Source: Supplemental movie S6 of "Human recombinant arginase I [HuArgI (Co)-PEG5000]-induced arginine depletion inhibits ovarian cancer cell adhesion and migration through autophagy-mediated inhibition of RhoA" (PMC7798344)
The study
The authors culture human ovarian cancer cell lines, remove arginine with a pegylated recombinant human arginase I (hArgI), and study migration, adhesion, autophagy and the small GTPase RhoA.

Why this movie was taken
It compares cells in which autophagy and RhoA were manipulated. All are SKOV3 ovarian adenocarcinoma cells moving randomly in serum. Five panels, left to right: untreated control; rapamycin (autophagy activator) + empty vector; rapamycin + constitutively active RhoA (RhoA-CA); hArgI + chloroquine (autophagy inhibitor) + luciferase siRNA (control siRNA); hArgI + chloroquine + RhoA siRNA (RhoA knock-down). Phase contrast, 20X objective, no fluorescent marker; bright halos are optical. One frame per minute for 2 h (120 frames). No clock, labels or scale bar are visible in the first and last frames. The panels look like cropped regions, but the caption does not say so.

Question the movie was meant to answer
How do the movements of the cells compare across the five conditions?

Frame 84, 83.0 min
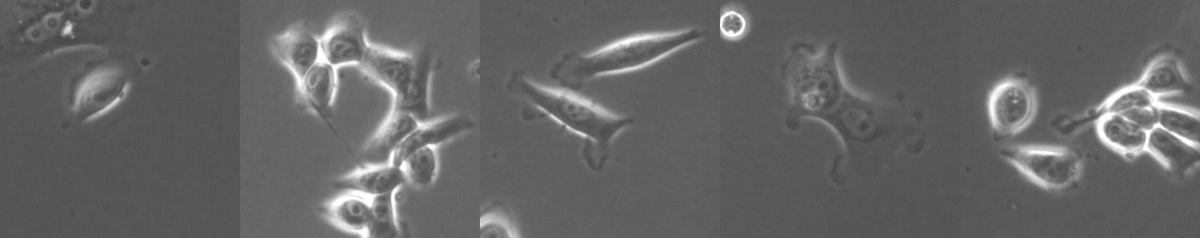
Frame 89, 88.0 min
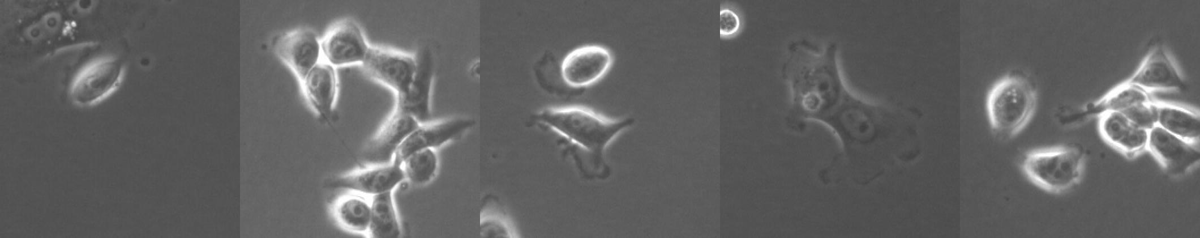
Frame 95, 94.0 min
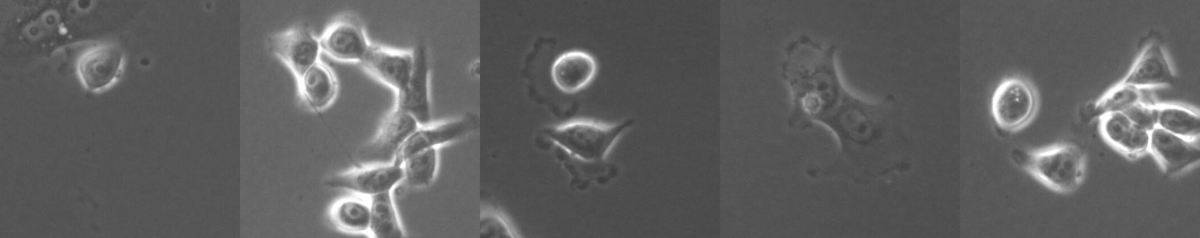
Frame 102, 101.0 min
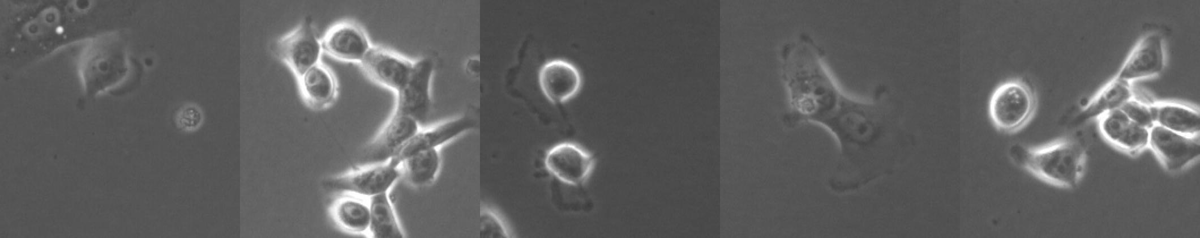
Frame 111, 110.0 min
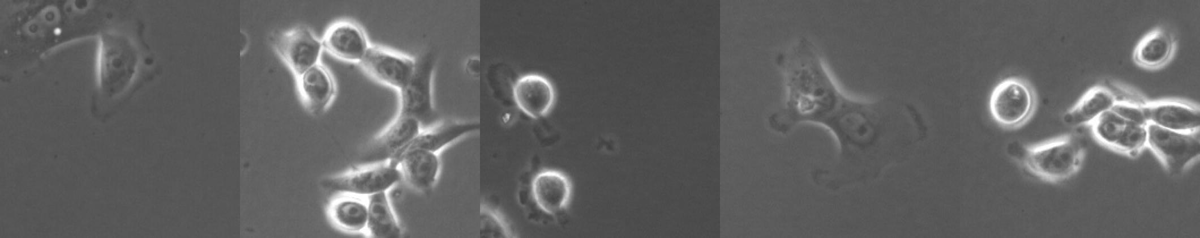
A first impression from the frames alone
Two RhoA-CA cells switch, about 17 min apart, from a long spindle to a compact dome with a thin lamella, and neither reverts. Seen: each cell spends a long time stretched between opposed ruffled ends, loses one end within about a minute (83-84 min and 100-101 min), rounds over the next minutes and then moves as a bright body behind or beside a broad lamella until the end. Inference: losing one anchorage may move the cell between two semi-stable states, a stalled tug-of-war and a compact, one-front crawler. Active RhoA could favour this by storing tension, so rear failure would trigger migration instead of merely following it.

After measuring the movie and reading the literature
Stretched cancer cells snap into crawling rounded domes
Two of two stretched ovarian cancer cells carrying active RhoA let go at one end within about a minute and crawled off as rounded domes, but a few cells without that gene made a similar change, so the movie does not show that RhoA is the cause.

A crawling cell has to let go at the back. A cell with active fronts at both ends can stall, stretched, until one end fails; what remains is a shortened body behind one front. The first reader saw this in two SKOV3 cells given rapamycin and constitutively active RhoA, and proposed a durable switch that RhoA may favour. The deciding comparison, isolated vector-only cells, is not in the movie: that panel is one cluster.

The events are real, in 2 of 2 cells. The upper cell's right end held until frame 84, then lost about 48 pixels in one minute. The lower cell's tail crept back until frame 101, then lost 27 pixels in one minute. Both became bright domes with lamellae. The upper cell, nearly stationary beforehand, then moved 75 pixels almost straight in 29 minutes. There the snap came before migration. The lower cell was already triangular and reshaping, so that order holds in 1 of 2.

Durability is weak. Neither dome reverted, but they were watched for only 36 and 19 minutes. The upper cell began compact and became the spindle over tens of minutes; the lower lost an end at frames 11-17, shortened, and was a spindle again by about frame 52, without passing through a dome. The upper dome is lengthening between opposed lamellae at the end.

Active RhoA is not required. Three arginase-treated cells without it made a similar change. One in movie S5 went from dome to tailed teardrop and snapped back between frames 85 and 86. Two in S3 collapsed within two frames; one re-spread by frame 90. Against an ordinary reading, no untreated or vector-only cell shows so clean a dome, and the S5 condition retains much active RhoA (Fig. 5a). With RhoA knocked down, two cells rounded, one slowly, and neither crawled as these domes did. An effect of RhoA on rate or persistence is therefore open.

The best reading is ordinary tail release in a stick-slip crawler. Tension, adhesion failure and causation are inferred. Contact with the neighbour may have helped set the timing.

The source paper plots speed for this experiment (Fig. 5c); no passage found discusses these shapes. Spontaneous switching between stationary two-ended and moving states is already described for mesenchymal cells, and abrupt fibroblast tail retraction is stated in an abstract. What is left as new is one instance, in two cells.

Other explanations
1. RhoA-CA creates or stabilises a durable two-state switch (about 7%). For: 2 of 2 cells end as domes; 2 RhoA-siRNA cells round but barely crawl. Against: 3 cells without RhoA-CA make a similar change, 2 of them reversibly; compact-to-spindle change in the RhoA-CA panel itself. Transfection of these two cells is unverified: no marker.
2. Contact-driven repolarisation (about 8%, and may add to the best explanation). For: the two cells lie end to side from about frame 47 to 84, and the lower starts to reshape around frames 83-91 as the upper collapses. Against: the upper cell moves towards and past its neighbour, and contact lasted over 30 min before the snap.
3. Mitotic rounding or death (about 2%). Against: broad ruffling lamella, directed crawling, no division by frame 120.
4. Focus, illumination or splice artefact (about 1%). Against: neighbouring cell and debris keep position across the snaps.
5. Global adhesion loss from handling or light (about 2%). For: the vector and siRNA panels become brighter and rounder late. Against: the Luc-siRNA panel stays flat (supplied frames), and the snaps are not simultaneous.

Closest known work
Nearest opened: PMC11062138 (passages; review of mesenchymal migration on 1D lanes). Same: cells with protrusions at both ends pass spontaneously between stationary spread and moving states, explained by adhesion-clutch noise plus membrane tension. Differs: lanes, not 2D; MDA-MB-231 and others; no RhoA-CA; states defined by length and motion, not a dome shape. Left as new: only the instance in SKOV3 under rapamycin + RhoA-CA (2 cells).
Hennig 2020, PMC6941913 (not available; title only): stick-slip adhesion triggers symmetry breaking and directional migration, close to the proposal that rear failure triggers migration.
PMC10881163 (abstract only): fibroblasts show irregular, abrupt retraction of a narrow tail. Same snap; different cell.
PMC4848558 (opened in part): Rho needed for tail retraction on 2D. Same direction of Rho effect; loss of function, leukocytes.
PMC3086868 (abstract): keratocytes small and round at low adhesion. PMC5206284 (abstract): model of stationary/moving bistability. PMC5863766 (abstract): raises rear-driven initiation of migration.

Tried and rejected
Whole-cell segmentation for aspect ratio over time works while cells are apart but merges or swaps them around frames 85-101; those values were dropped, and the a check 'upper dome' track followed the lower cell. The RhoA-siRNA track in a check merged with the cluster, so rounding there is by eye from a check. The S5 aspect ratio included lamella and did not capture the snap; a check images are used. The S5 ring track moved 70.5 px net over a 212 px path in frames 1-57, so a dome without RhoA-CA also moves, but less straight than the upper RhoA-CA dome; the scales of the two movies may differ. Its frames 91-120 start with a bad lock (score 23) and are not used. Tip positions and ring tracking replaced segmentation. Disfavoured: artefact, mitosis, death. Not supported: RhoA-CA as a requirement, irreversibility. Not tested: any effect of RhoA-CA on rate.

